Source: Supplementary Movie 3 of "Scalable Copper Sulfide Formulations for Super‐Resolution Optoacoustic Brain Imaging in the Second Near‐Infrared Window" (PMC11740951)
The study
The authors make copper sulfide nanoparticles and microparticles as contrast agents for optoacoustic imaging (laser pulses in, ultrasound out), inject them into mice, and test them for imaging brain blood vessels and for safety.

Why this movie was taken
It belongs to the microparticle tests. An anaesthetised female athymic nude mouse received 100 µL of CaCO3@CuS/PDA microparticles (about 3.6 µm wide, 2 × 10^8 per mL) through the tail vein; the head was imaged in 3D at 1064 nm. The same volume is shown in three wireframe boxes: transverse, coronal and sagittal views (panels unlabelled). Orange is the vessel image; the legend calls it the localization (LOT) image, though it may be the conventional optoacoustic image. Green is the differential optoacoustic signal, filtered to separate changing signal from static background. The full recording was 36 000 frames over 6 min; which part is shown, the playback rate and the scale are not given.

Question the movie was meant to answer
After injection, where does green signal appear relative to the orange vessels, and how does it change from frame to frame?

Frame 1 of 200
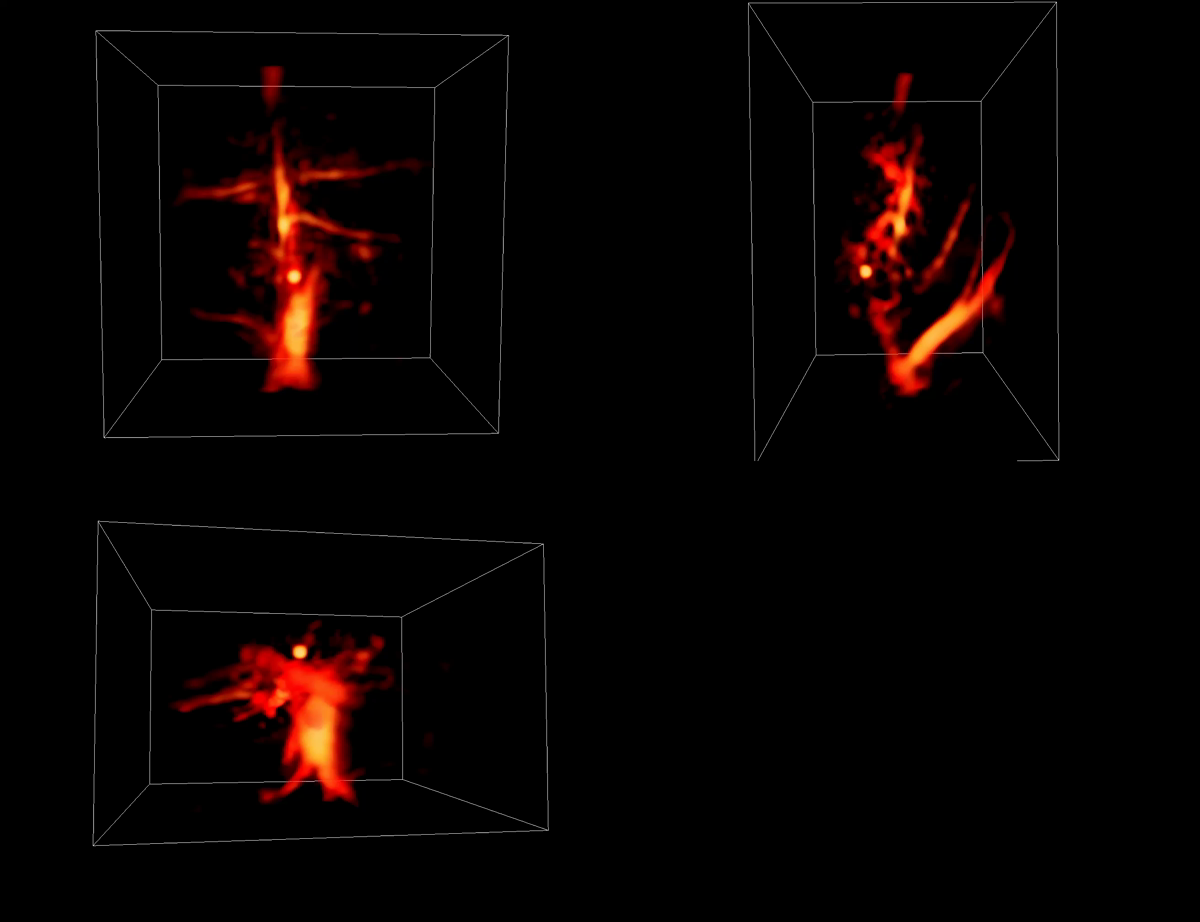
The system is the blood circulation of a living mouse brain. Arteries feed a capillary bed, and cortical and deep veins drain it into large venous sinuses. Hemoglobin absorbs only modestly at 1064 nm, whereas the copper sulfide on each microparticle absorbs strongly. Particles injected into the tail vein must pass through the right heart, lungs and left heart before entering the brain. At about 3.6 µm they are smaller than red cells, so many should squeeze through capillaries, though some may lodge; in general, liver and spleen macrophages clear such particles. The dose is about 2 × 10^7 particles, probably one per several hundred to a thousand red cells, sparse enough that passing particles could make local signal fluctuate. The differential channel tests for that.

For now, only the vessel image is present, with no differential signal in any view. A midline trunk, probably the superior sagittal sinus, receives side branches that look like cortical veins. The thick vessel running obliquely into the depth is probably the straight sinus or vein of Galen system. The compact bright spot lies apart from the main trunks and superficially, so it may be a scalp absorber or stationary particle cluster. The absence of differential signal cannot show that the blood is particle-free, since the injection time is unknown.

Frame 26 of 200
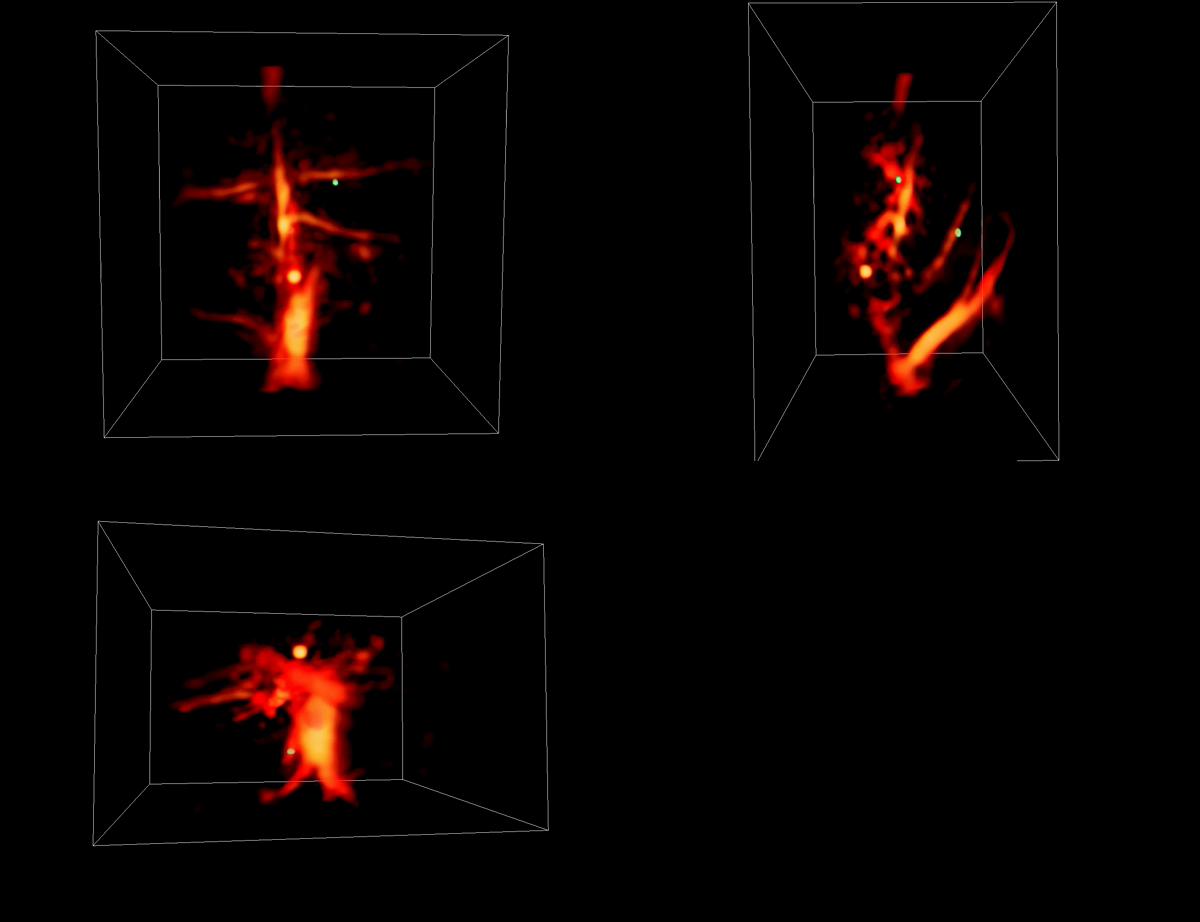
Blood now carries sparse, strongly absorbing objects through the brain, and several can be followed. They come as one to four compact points, not a wave filling the venous tree, as expected if single microparticles or small clusters travel among far more numerous red cells. Near the trunk, one enters alongside the rostral lateral branch, moves outward, then slows sharply as it leaves the branch and sinks. After a short gap without any signal, a second absorber starts the same course. The shared route must be a persistent vessel, probably an artery running with a vein and giving off a descending branch.

Another absorber appears below the fixed bright spot, rises just ahead of it and travels outward over the same hemisphere, while a deeper one moves away from the midline on the other side. A faint one drifts outward at the caudal lateral branch and nearly stops. The last deep point lies beside the slender deep vessel. Such stepwise paths argue against noise or pulsation, although speed is uncalibrated. The fixed bright spot gives no obvious differential signal, which fits a stationary absorber.

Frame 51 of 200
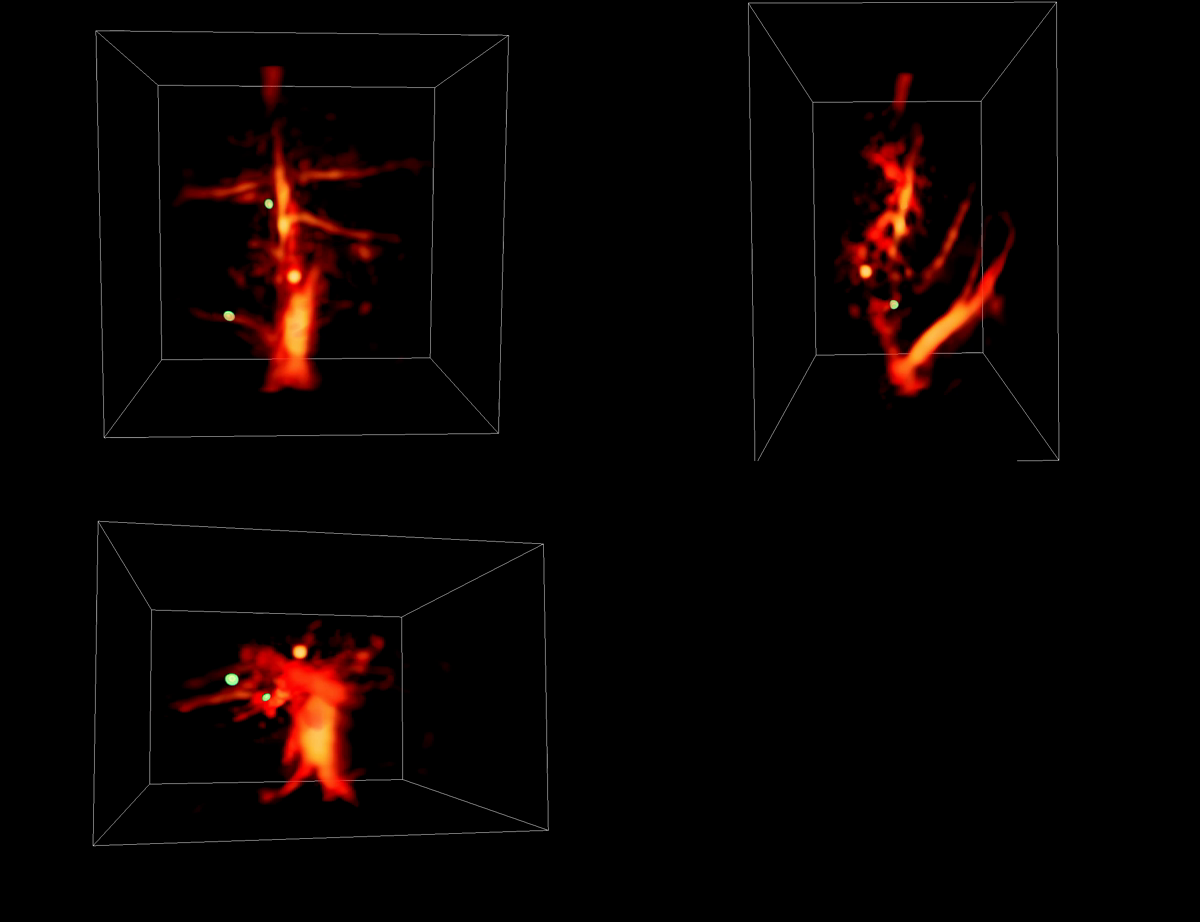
The brain's circulation now carries more of the sparse absorbers, up to five at once, then for several frames almost none, before two appear on the other side of the midline, one on the caudal lateral branch and one beside the trunk. This uneven arrival is what chance delivery of rare particles in blood would produce, rather than a bolus front.

One absorber moves caudally and upward along the slender deep vessel to a point below the fixed bright spot, then turns across the cortex away from the midline. Deep-to-surface, outward travel is opposite to drainage into the sagittal sinus, so this deep vessel is probably arterial. In mice, absorbing droplets have been detected in the azygos pericallosal artery of the midline, and one followed from a deep artery into superficial cortical vessels (PMC10275987).

Signal beside the rostral lateral branch strengthens, is joined by neighbours and fades, shifting only slightly outward over about fifteen frames. Others pass quickly along a more rostral fork, so slowing is local. Slow entry into a descending vessel, or successive particles there, would explain it; brief lodging cannot be excluded.

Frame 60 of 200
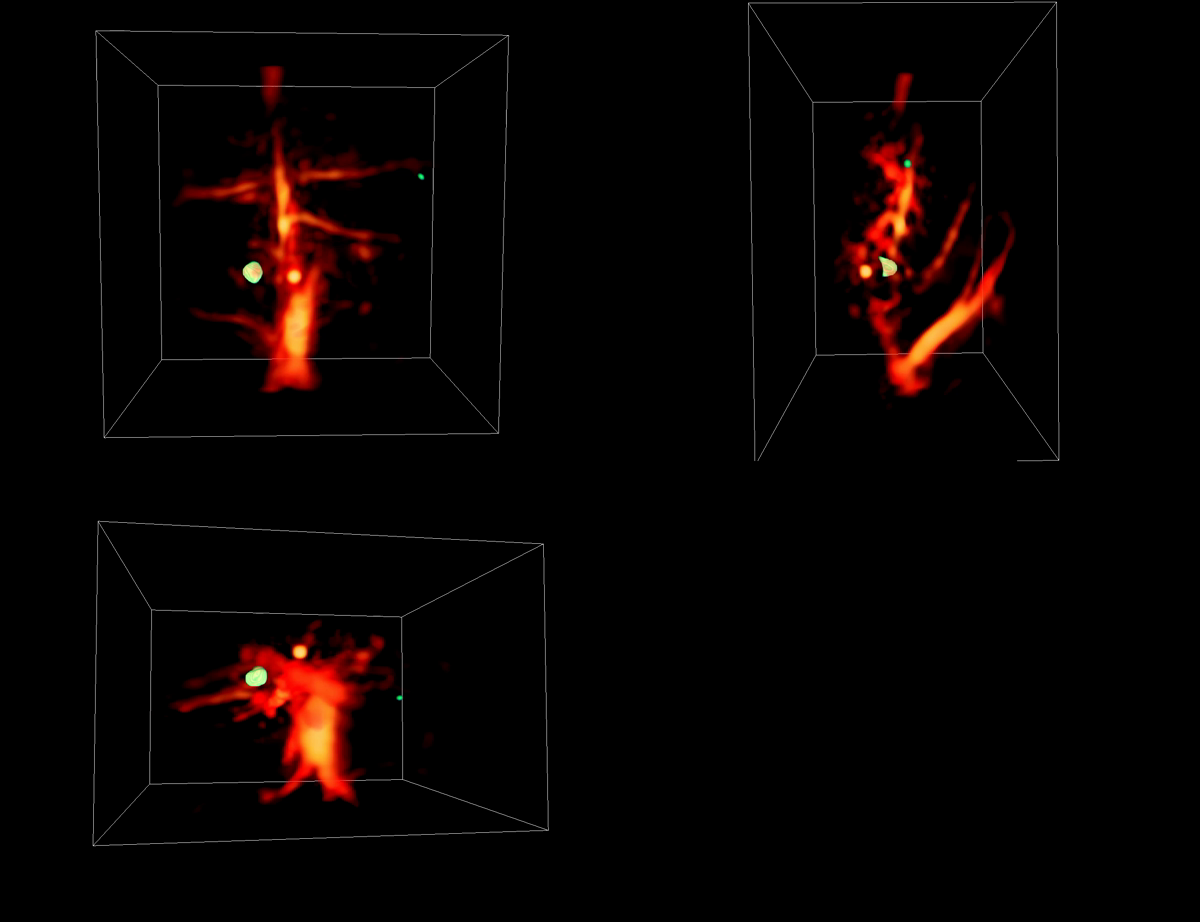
A strongly absorbing particle or cluster is now probably being carried by venous drainage. The point on the caudal lateral branch moves stepwise along it toward the midline, reaches the junction with the trunk and then disappears, and its path agrees in all three views. Cortical veins generally drain this way into the dural sinuses, so the path supports calling this branch a vein; speed remains uncalibrated. Random noise would be unlikely to trace a vessel so well.

Other blood moves the opposite way. An absorber leaves the caudal end of the slender deep vessel, appears beside and below the fixed bright spot, then moves away from the midline and toward the surface as it strengthens, repeating the earlier outward route and strengthening the case for an artery. On the same hemisphere, two absorbers in turn pass outward just caudal to the rostral branch, the second rising from the deep midline. Arterial supply and venous drainage therefore seem to share this cortex. The brightening may mean a cluster, several particles close together, or stronger light nearer the surface; it does not show one particle growing.

A faint late point near the opposite rostral branch tip is too brief to trace.

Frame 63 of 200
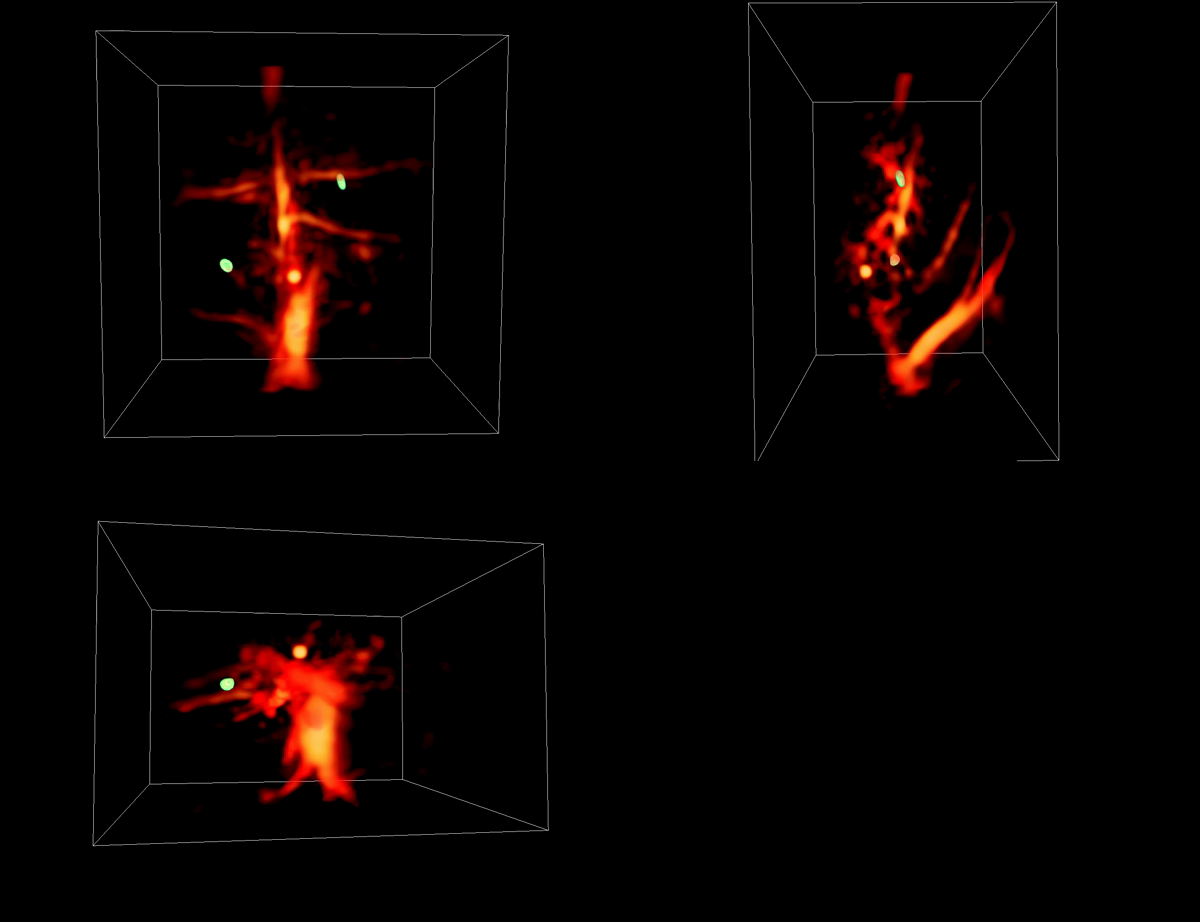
The absorber that appeared beside the fixed bright spot is still being carried outward across the cortex, away from the midline. It shifts laterally and slightly rostrally in successive steps while its signal shrinks. It now sinks a little instead of continuing toward the surface, as a vessel following the brain's curved side might. Steady movement in one direction argues against lodging and favours a real but unresolved vessel, either a small artery or a vein draining laterally. The fading may mean a loosening cluster or weaker light at depth.

On the opposite side, signal passes from near the rostral branch tip to a point on the branch, then slightly farther toward the midline. This would fit venous drainage, as in the caudal branch, but the first jump is much larger than the second, so two particles are equally possible. The last signal strengthens and stretches across the branch, not along it, suggesting a particle in a crossing or joining small vessel, or neighbouring particles not resolved apart.

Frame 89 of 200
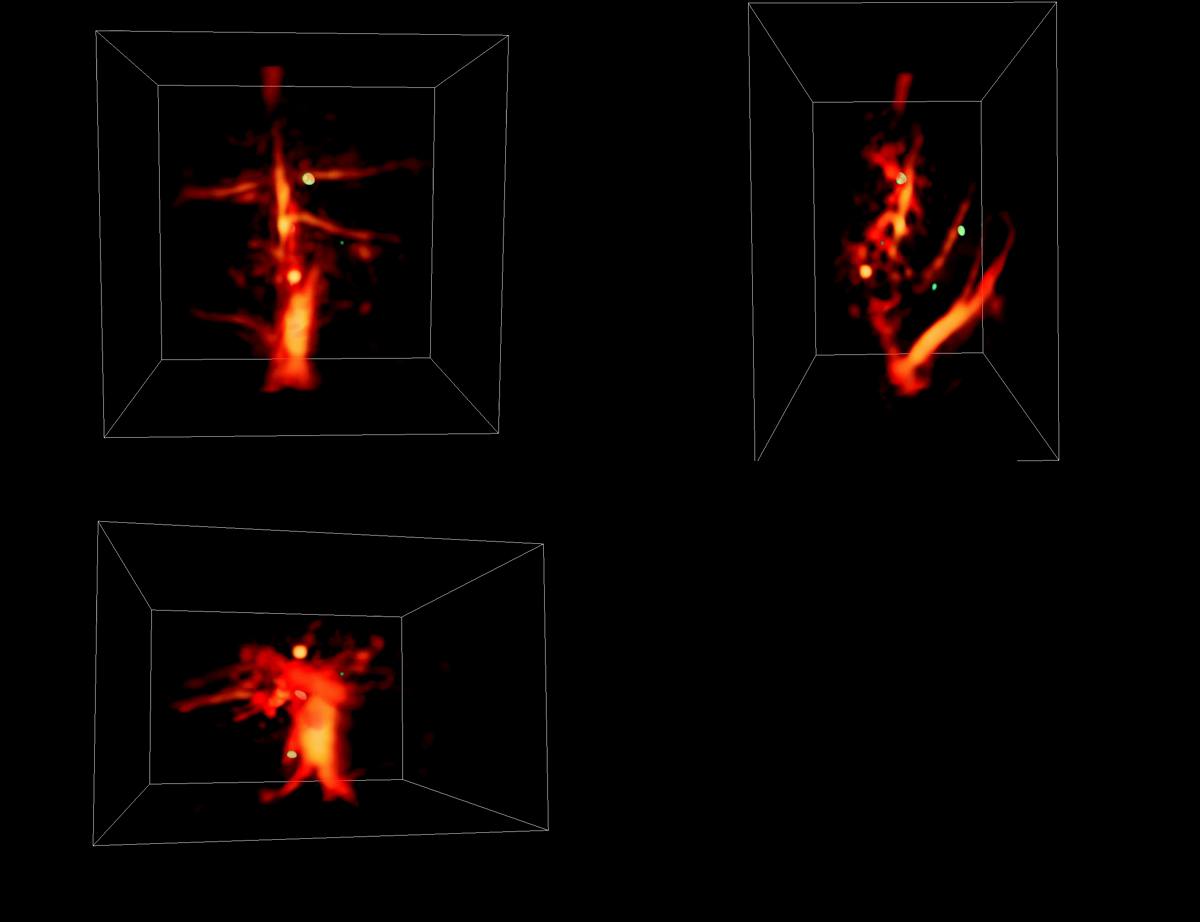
Blood is now seen leaving the cortex along both rostral branches while it enters by other routes. On one side an absorber travels along the rostral branch toward the trunk in even steps. On the other, one drifts slowly inward and others follow faster, the last reaching the trunk. Repeated inward travel along resolved branches makes both probably cortical veins.

A second outward route mirrors the earlier one on the other hemisphere. A point appears beside the fixed bright spot but well below it, then moves away from the midline and toward the surface, fading and slowing as it goes. Deep-to-superficial, midline-to-lateral travel opposes drainage into the sagittal sinus, so both outward routes are probably arterial, branches rising from the fissure between the hemispheres.

On the first route, the absorber continues outward until it fades. A following one starts closer to the midline and then turns caudally, which suggests that this artery forks. Two deep points also appear, one beside the slender deep vessel and one near its caudal end, strengthening the evidence that absorbers travel along it.

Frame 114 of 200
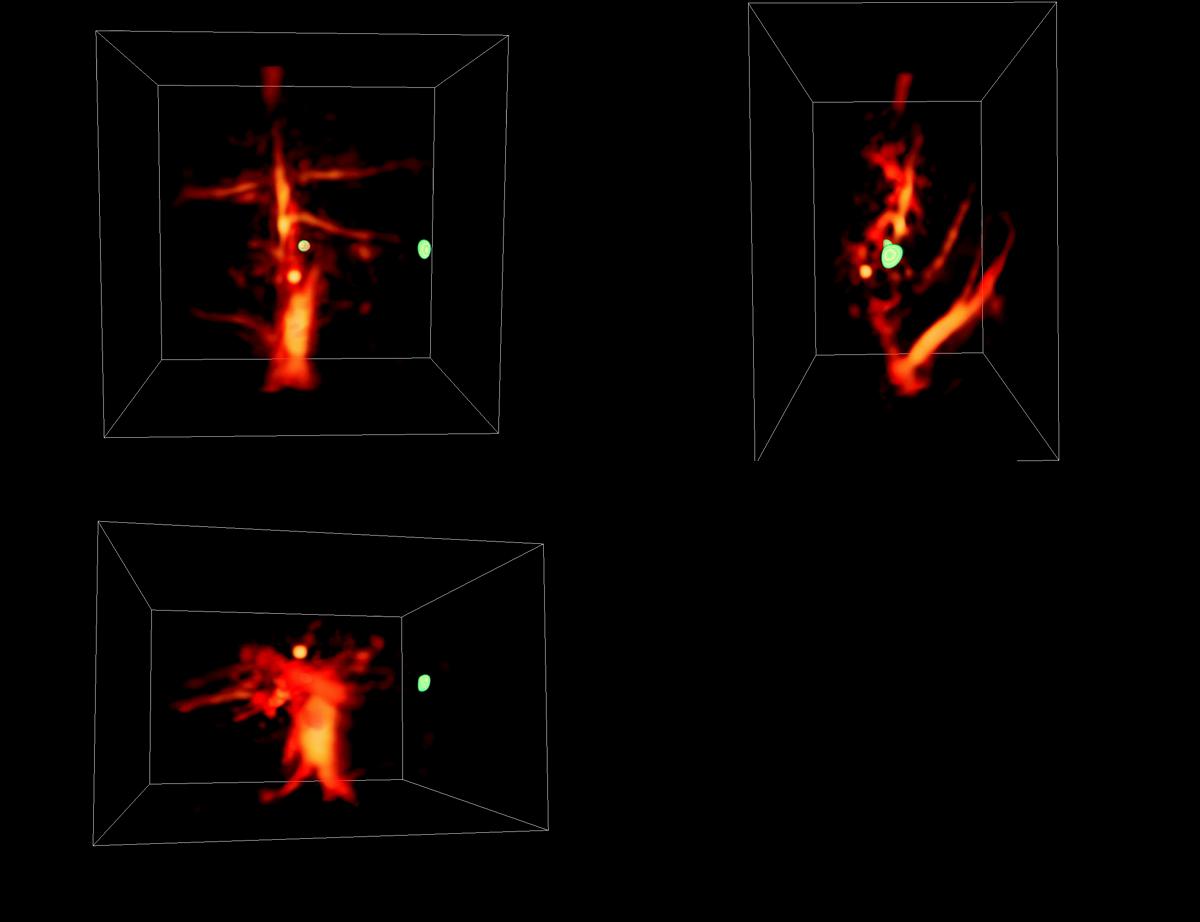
The slender deep vessel now carries an absorber all the way from the deep midline to the cortical surface. The point moves caudally and upward along it, leaves its caudal end, keeps rising and then turns outward near the caudal lateral branch. The internal cerebral veins also run caudally at depth, but venous blood would not then spread over the cortex, so this vessel is probably an artery such as the azygos pericallosal artery.

A second absorber climbs the same vessel soon afterward, but leaves it more rostrally and reaches the start of the second outward route, so this trunk probably feeds several branches. Another rises near the trunk and passes outward just caudal to one rostral branch, beside the vein there.

On the first outward route, a strong, irregular signal near the fixed bright spot moves outward and rostrally as it shrinks, then a new one starts closer to the midline. The irregular outline suggests several nearby absorbers or a loose cluster.

Far laterally on the opposite hemisphere, a weak signal vanishes and later returns much stronger at nearly the same depth and position. A small unresolved vessel could carry both particles, but reconstruction noise near the edge of the volume is also plausible.

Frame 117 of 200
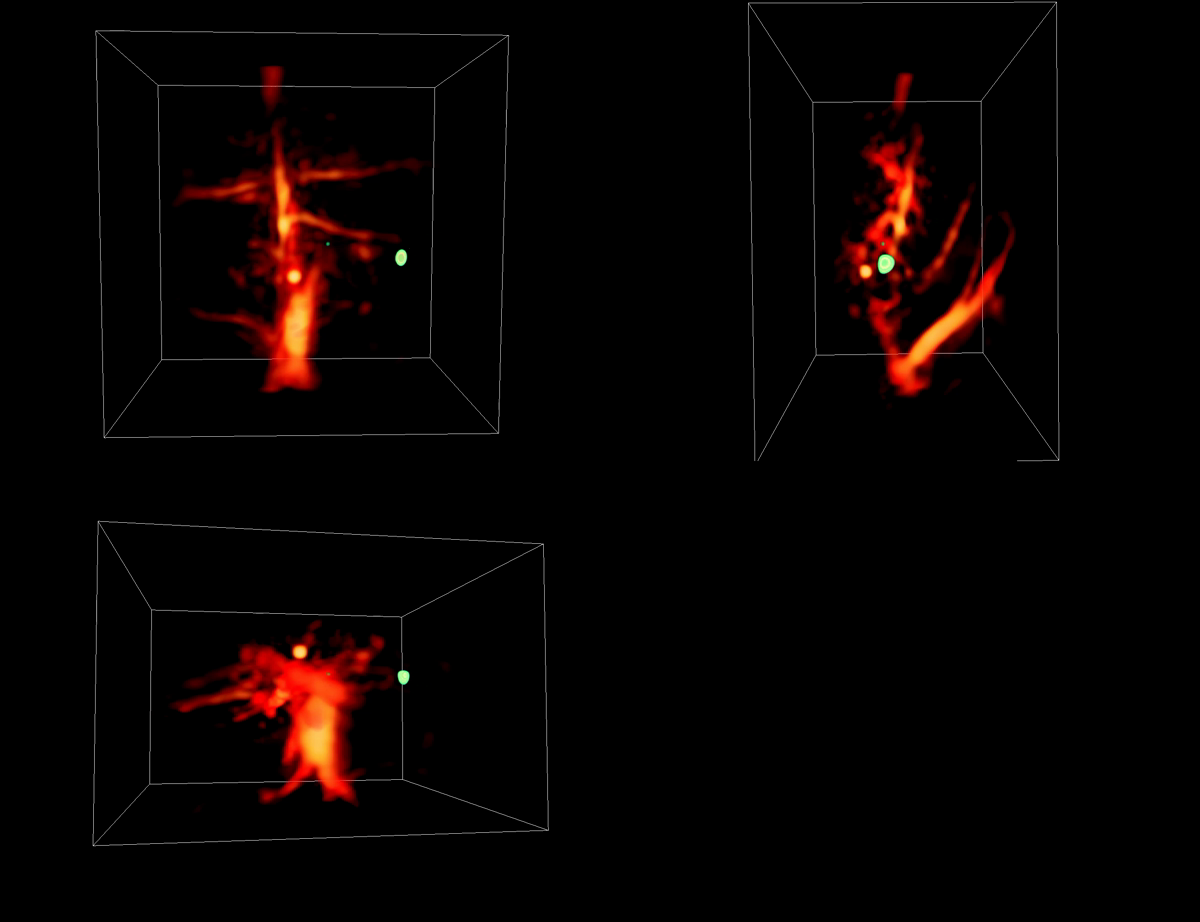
An absorber at the far lateral edge of the hemisphere is now being carried inward over the side of the brain. The strong lateral signal moves toward the midline, caudally and slightly toward the surface, and these directions agree across all three views. Such coherent travel makes the reconstruction noise I raised earlier unlikely here, and argues against a lodged particle. No resolved vessel marks the path. It could be a cortical vein draining medially, but in mice middle cerebral artery branches also climb from the side toward the midline, so direction alone cannot separate them. The signal shrinks and then partly recovers, probably from changing detectability rather than a changing particle.

On the second outward route, the near-midline signal vanishes, then a barely detectable point appears farther lateral and slightly shallower. This continues the expected outward course, but the gap and weakness leave a second particle or noise possible. If both paths are real, blood is moving in opposing directions within one hemisphere, through separate vessels.

